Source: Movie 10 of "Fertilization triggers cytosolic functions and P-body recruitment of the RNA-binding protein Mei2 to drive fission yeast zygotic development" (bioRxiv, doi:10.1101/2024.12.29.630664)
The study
The authors use live imaging and genetics in Schizosaccharomyces pombe to study Mei3, the kinase Pat1 and Mei2, which control development after two gametes fuse into a zygote. They ask where in the cell these proteins are and what they do there.

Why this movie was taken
It films mating of the SMS (simplified meiotic signaling) strain, in which the native mei3, pat1 and mei2 genes are deleted and Mei2-sfGFP is expressed from the zygote-specific mei3 promoter. Row A: brightfield and Mei2-sfGFP (green). Rows B and C: brightfield, Mei2-sfGFP (green), a P-body component tagged with mCherry at its own locus (magenta; Edc3 in B, Dcp2 in C), and overlay. Printed clocks (hr:min) start at 00:00; A ends at 21:20, while the clock above B and C ends at 14:00. The rows therefore do not share one clock. Some frames are repeated. Scale bars 2 µm.

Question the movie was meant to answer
In cells lacking Mei3 and Pat1, when and where is Mei2-sfGFP seen during sexual reproduction, and how does its distribution compare with that of the P-body markers?

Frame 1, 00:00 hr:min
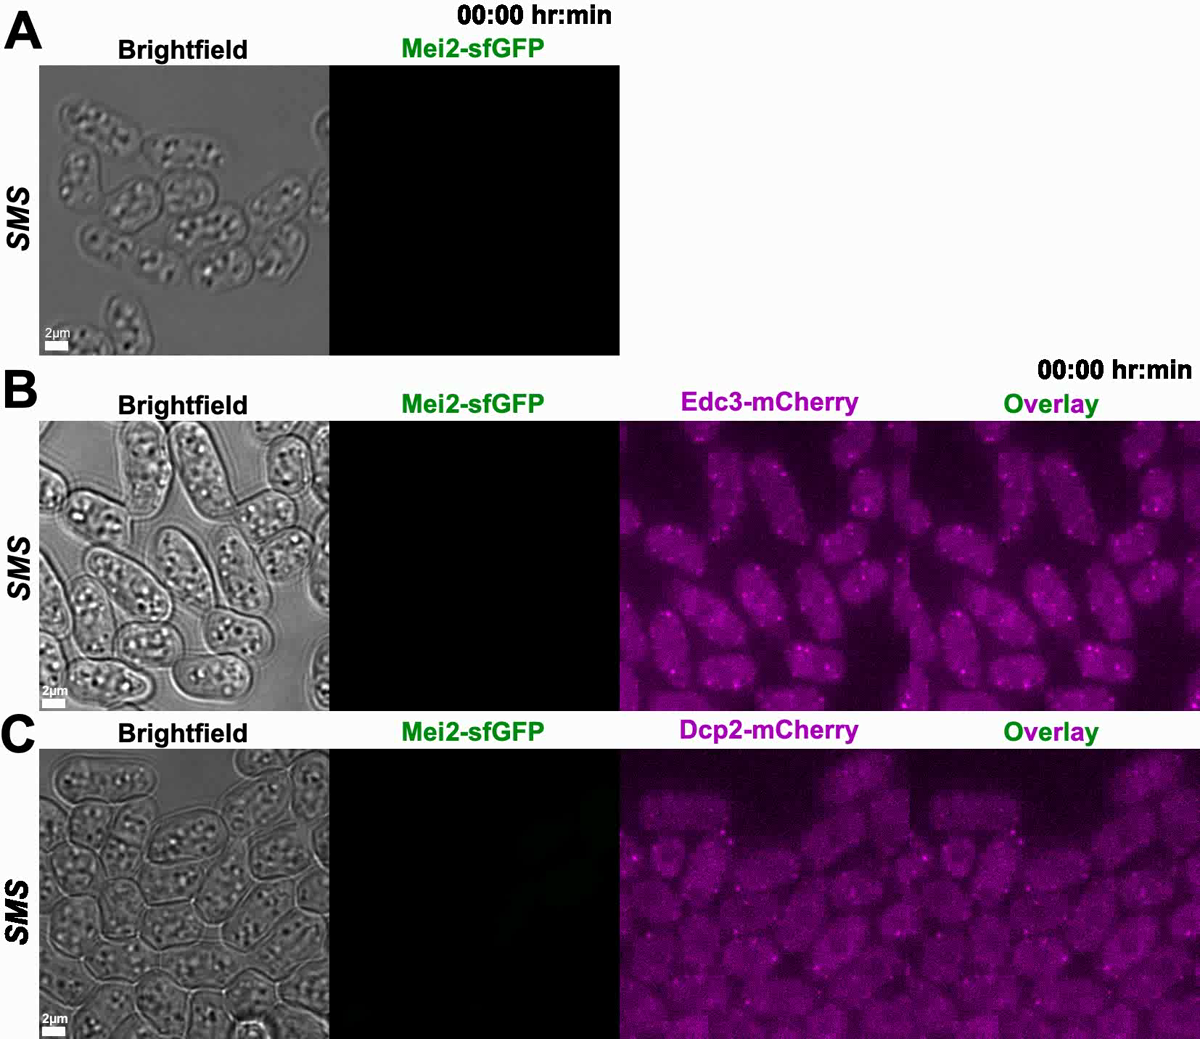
Most of these fission yeast are still separate gametes, or cells becoming gametes, but the first zygotes have probably already formed in the Dcp2 field, where Mei2-sfGFP sits just above background in two neighbouring pairs. The rest are short, rounded rods full of granules, as expected under the nitrogen starvation that normally induces mating. In the Edc3 field several cells already touch a partner, with a wall apparently still between them.

In wild type, P and M partners grow toward each other and fuse. Fusion brings together the mating-type-specific factors Pi and Mi, which switch on mei3. Mei3 then inhibits the kinase Pat1, which otherwise restrains the RNA-binding protein Mei2, and freed Mei2 drives meiosis and helps block further mating. The SMS strain shortcuts this relay: with native mei3, pat1 and mei2 deleted, the mei3 promoter makes Mei2-sfGFP directly, so its signal should report both zygotic transcription and where Mei2 goes without Pat1 or Mei3.

Every cell in the first and Edc3 fields, and most in the Dcp2 field, is dark for Mei2, consistent with a promoter that is silent before fusion. The P-body machinery is already in place: Edc3, a scaffold, and Dcp2, the decapping enzyme, each fill the cytoplasm diffusely and concentrate in small puncta, more distinct for Edc3. These mRNA-decay condensates therefore exist in cells without detectable Mei2; the test is whether Mei2, once made, joins them.

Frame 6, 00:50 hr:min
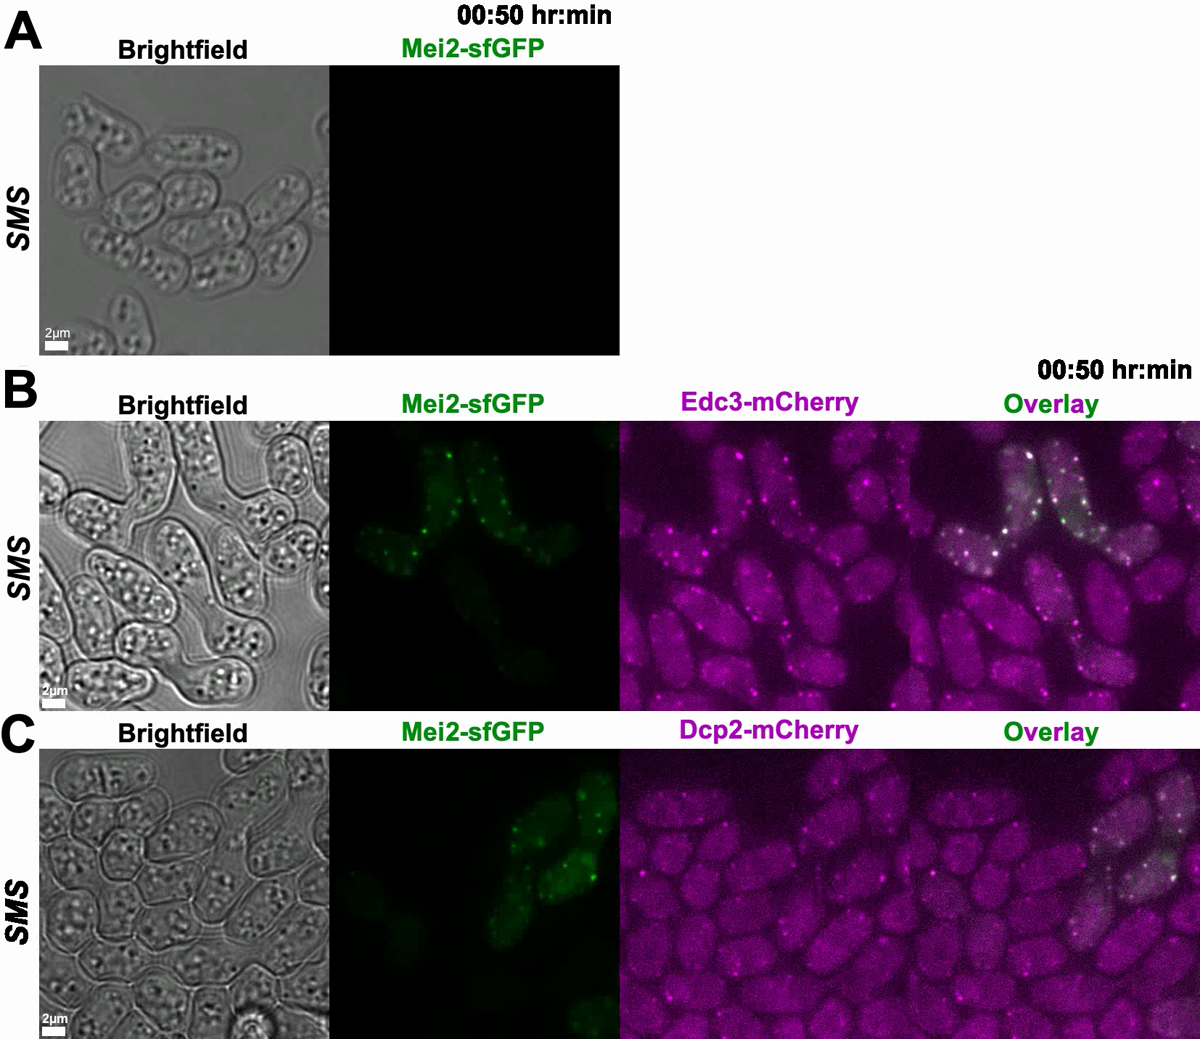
Several mating pairs have become zygotes and switched on the mei3 promoter, and the new Mei2 is gathering in P-bodies. In the Edc3 field, the contact walls of two bent pairs give way to continuous necks by about 00:20. Mei2-sfGFP is just detectable in both pairs at 00:10, clear in both halves by 00:20, and in distinct puncta from about 00:30. A third pair first glows at about 00:30 and is still diffuse at 00:50. Transcription, translation and sfGFP maturation take time, so the first pairs probably fused near or before the start.

Most Mei2 puncta there coincide with Edc3 puncta. Neighbours with Edc3 puncta but no Mei2 argue against bleed-through and suggest Mei2 is recruited to existing condensates, probably through RNA or protein contacts. Neither Pat1 nor Mei3 is needed for this.

In the Dcp2 field, the two faint pairs brighten steeply and gain Mei2 foci, most of which match Dcp2, while another pair glows weakly and evenly from about 00:20. One long cell without Mei2 lays down a septum by 00:30, so not every starved cell has left the division cycle. The first field remains dark, as expected if no pair there has fused.

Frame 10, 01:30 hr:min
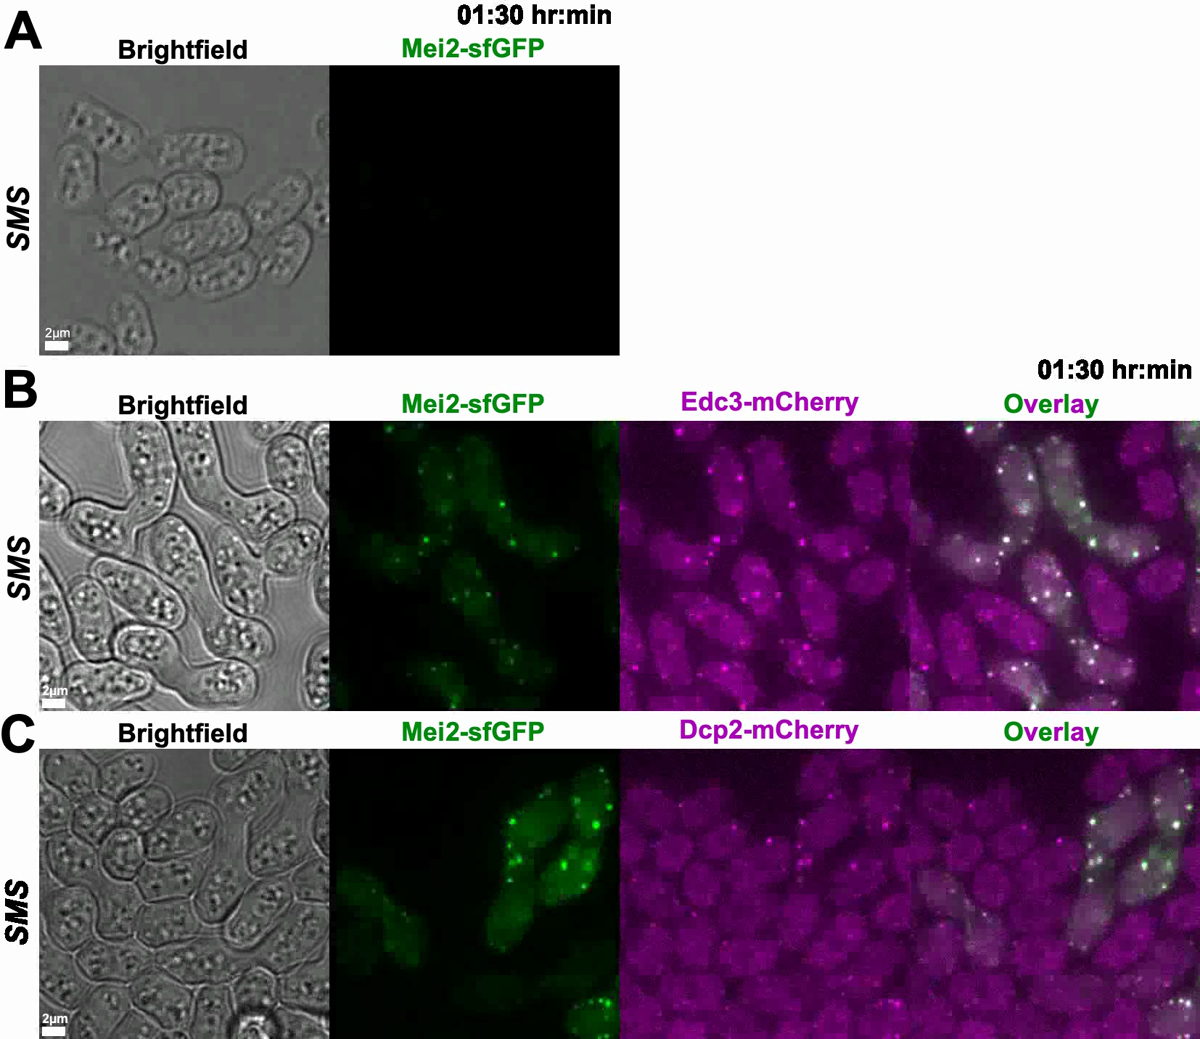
More zygotes are switching on the mei3 promoter, each on its own schedule, and in the Edc3 field Mei2 again fills the cytoplasm first and then concentrates in P-bodies. The third pair there, only faintly diffuse at 00:50, shows Mei2 puncta in both halves by 01:10 and clearer ones by 01:30. Its Edc3 puncta were present before its Mei2 puncta, which strengthens the case for recruitment into existing condensates. A further cell at the field edge lights up from about 01:00 and has puncta by 01:20. Puncta probably emerge as rising Mei2 fills binding sites there, though sensitivity could hide the earliest recruitment.

In the Dcp2 field, the first two pairs brighten further and gain sharper foci, several coinciding with Dcp2. The pair that was weak and even at 00:50 roughly triples its Mei2 but is still mostly diffuse over an hour after first glowing, so the step from diffuse to punctate is not equally fast in every zygote. Other cells beside it and toward the field edge begin to glow too. The first two pairs in the Edc3 field keep their puncta, so the association lasts. The first field shows no convincing Mei2.

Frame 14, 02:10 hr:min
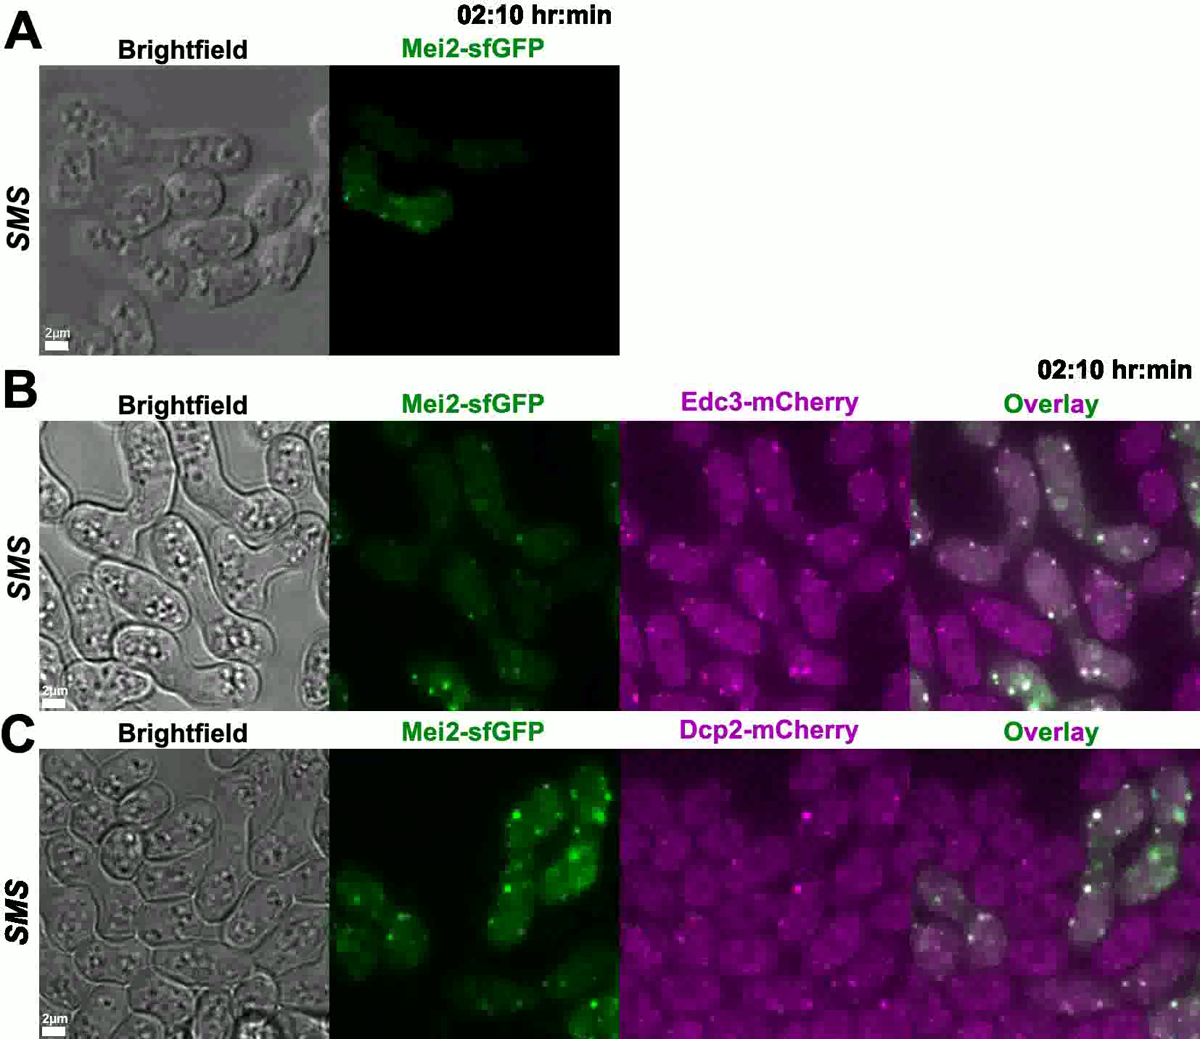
The first field's mating pairs have now switched on the mei3 promoter, and the leading zygote goes from diffuse Mei2 to puncta within about 20 to 30 minutes. Mei2 rises faintly in both halves of one bent pair by 01:40, fills it clearly by 01:50, and forms foci from 02:00, while a second, long pair begins to glow evenly across its two halves. Signal in both halves fits a shared zygotic cytoplasm; expression lag implies the leading pair fused before 01:40, so the earlier darkness did not prove that no pair had fused. These foci are probably P-bodies, but this field has no marker.

In the Edc3 field, a fourth zygote forms in view: the wall between two touching cells beside the third pair opens into a broad neck at about 01:40, and both halves carry faint, even Mei2 by 01:50 to 02:00. Mei2 thus becomes visible within roughly 20 minutes of fusion. The edge zygote there gains strong foci that overlap Edc3. The older pairs' foci look weaker at 02:10, but they were clear at 02:00 and this frame is heavily compressed, so I would not infer dissolution.

In the Dcp2 field, the pair that was diffuse at 01:30 now has distinct Mei2 foci, some matching Dcp2.

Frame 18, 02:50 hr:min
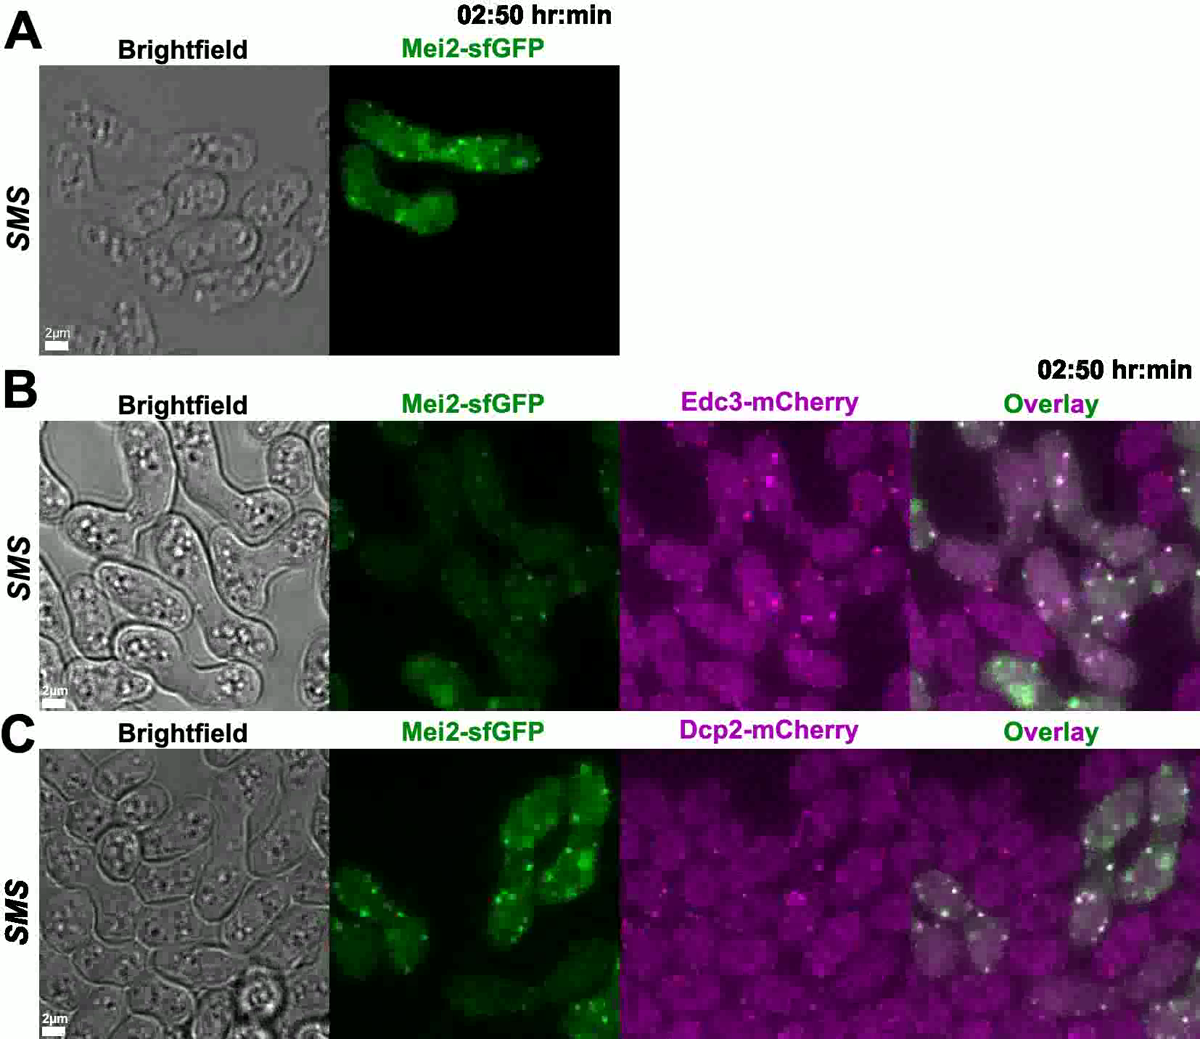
The first field's second zygote is now accumulating Mei2 quickly. It was faint at 02:10, gained foci across both halves by 02:30, and by 02:50 roughly matches the leading pair. This is the same diffuse-then-punctate order, and it fits strong mei3-promoter output after fusion. In wild type, Pat1 phosphorylation promotes Mei2 degradation (PMC5614563), so its absence here probably helps Mei2 build up. The leading pair stays bright, but its cytoplasmic Mei2 now makes its foci stand out less.

In the Edc3 field, the newest zygote, fused at about 01:40, follows the same course: evenly lit at 02:10, it doubles its Mei2 and shows foci by 02:40 to 02:50, some on Edc3 puncta. The older zygotes there hold a plateau with only a few weak Mei2 foci at 02:20 to 02:40. In the Dcp2 field, the later pair keeps several Mei2 foci that match Dcp2.

Some foci could instead be the nuclear Mei2 dot known from wild-type meiotic prophase, but there is no nuclear marker to tell. I see no spores yet.

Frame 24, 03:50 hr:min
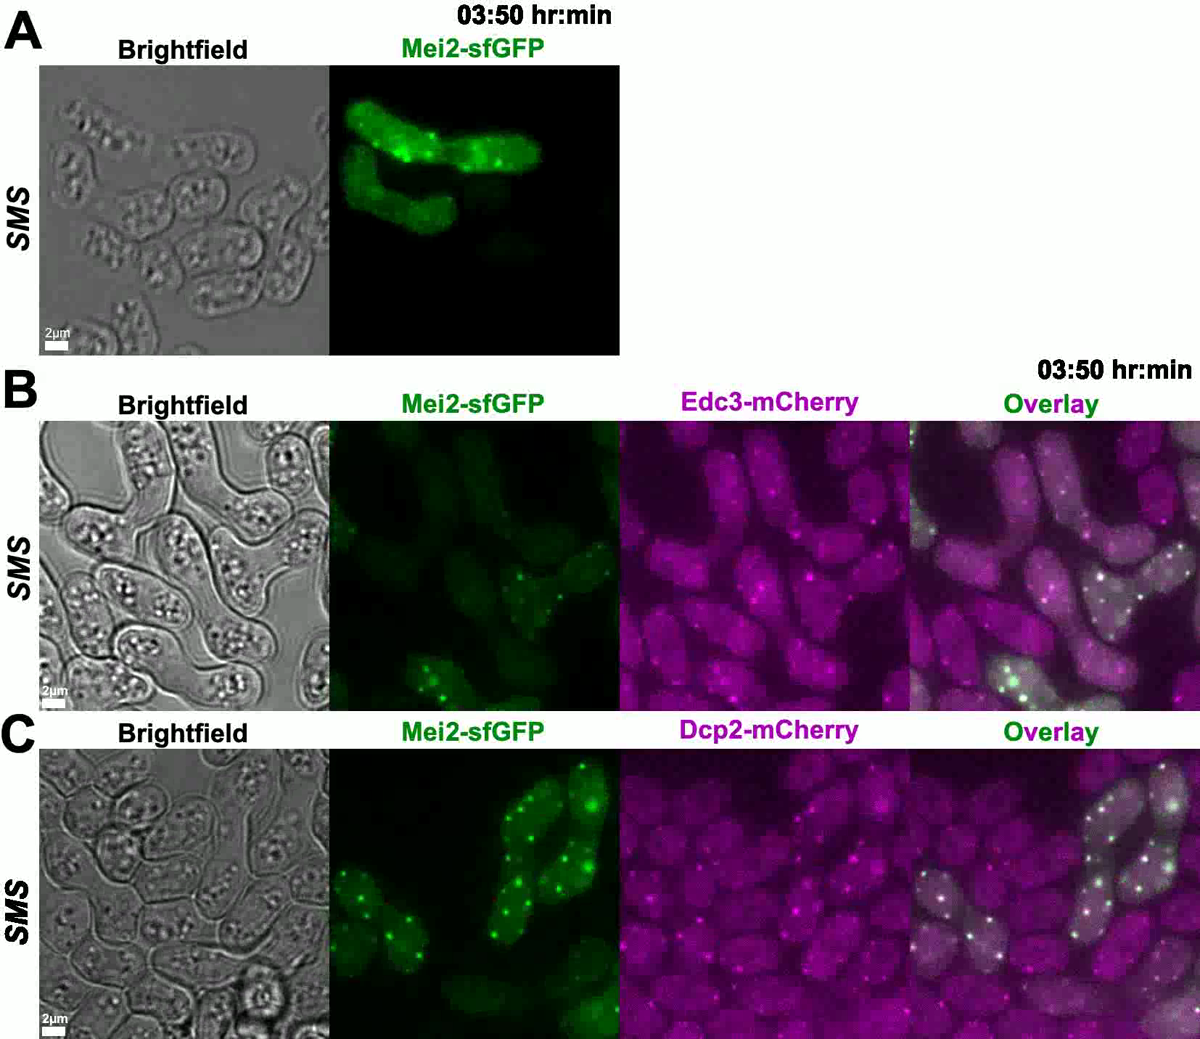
Mei2's hold on P-bodies is now differing between younger and older zygotes. In the Edc3 field, the newest zygote and the edge zygote carry Mei2 foci that match Edc3, while the third pair, punctate at about 01:30, has become almost even although its Edc3 puncta remain. Its overall Mei2 is about what it was when its foci were clear, so Mei2 level alone does not decide whether it is visibly enriched; time since fusion, and perhaps which RNAs it then finds, may matter more.

The Dcp2-field zygotes keep bright, well-separated Mei2 foci, most of them on Dcp2. These look crisper from 03:40, but the whole field sharpens then as image compression eases, Dcp2 puncta in cells without Mei2 included, so growth or coalescence of condensates is not shown.

In the first field, the second zygote overtakes the leading pair, which dims by roughly a quarter with weaker foci. Their divergence argues against bleaching alone and suggests a different balance of synthesis and turnover. A very faint signal in neighbouring cells at 03:50 may be another zygote switching on. I still see no spores.

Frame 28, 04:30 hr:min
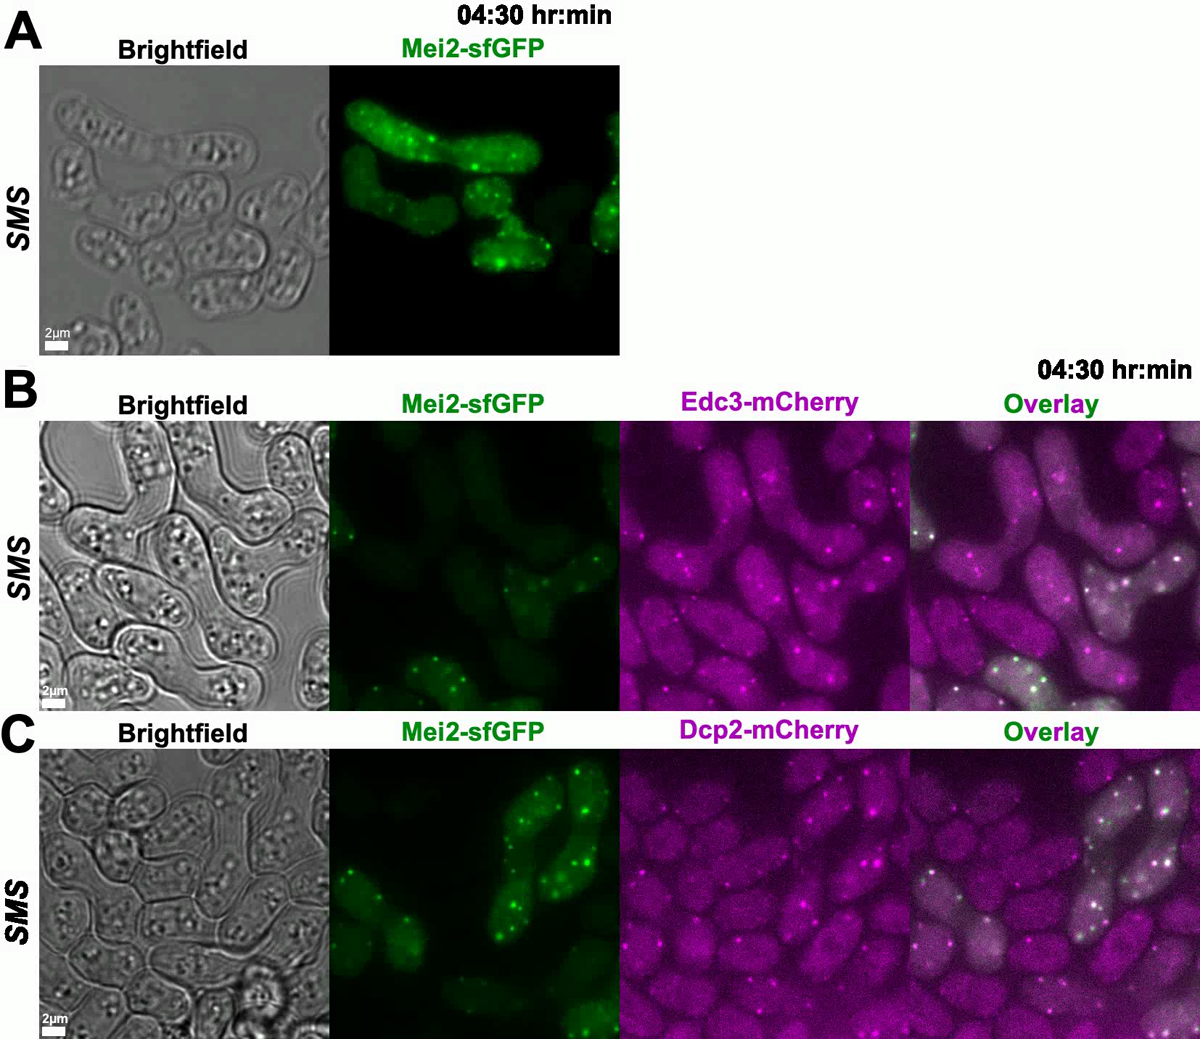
A third zygote in the first field has gone from barely detectable to bright, punctate Mei2 in about 40 minutes, confirming the faint signal at 03:50 as mei3-promoter activation. Both partners glow diffusely at 04:00, show fine foci from 04:10 and carry many distinct foci by 04:20. By 04:30 Mei2 also fills the narrow neck joining them, as expected of a fused pair sharing cytoplasm. Another zygote at the field edge starts at about 04:00 and has foci by 04:20, and a fourth well-resolved pair is first faintly visible at 04:20 to 04:30. Together these support recruitment to P-bodies soon after synthesis, though this field still lacks a marker. The leading zygote, over two hours ahead, is now dimmer, at about half its peak, and mostly diffuse, so prominent foci are not a fixed endpoint.

In the Edc3 field, the youngest and edge zygotes retain foci matching Edc3, and the Dcp2-field zygotes retain foci matching Dcp2. One Dcp2-field group shows fewer foci and more even Mei2; partial release or a focus shift could explain this. I see no clear spores.

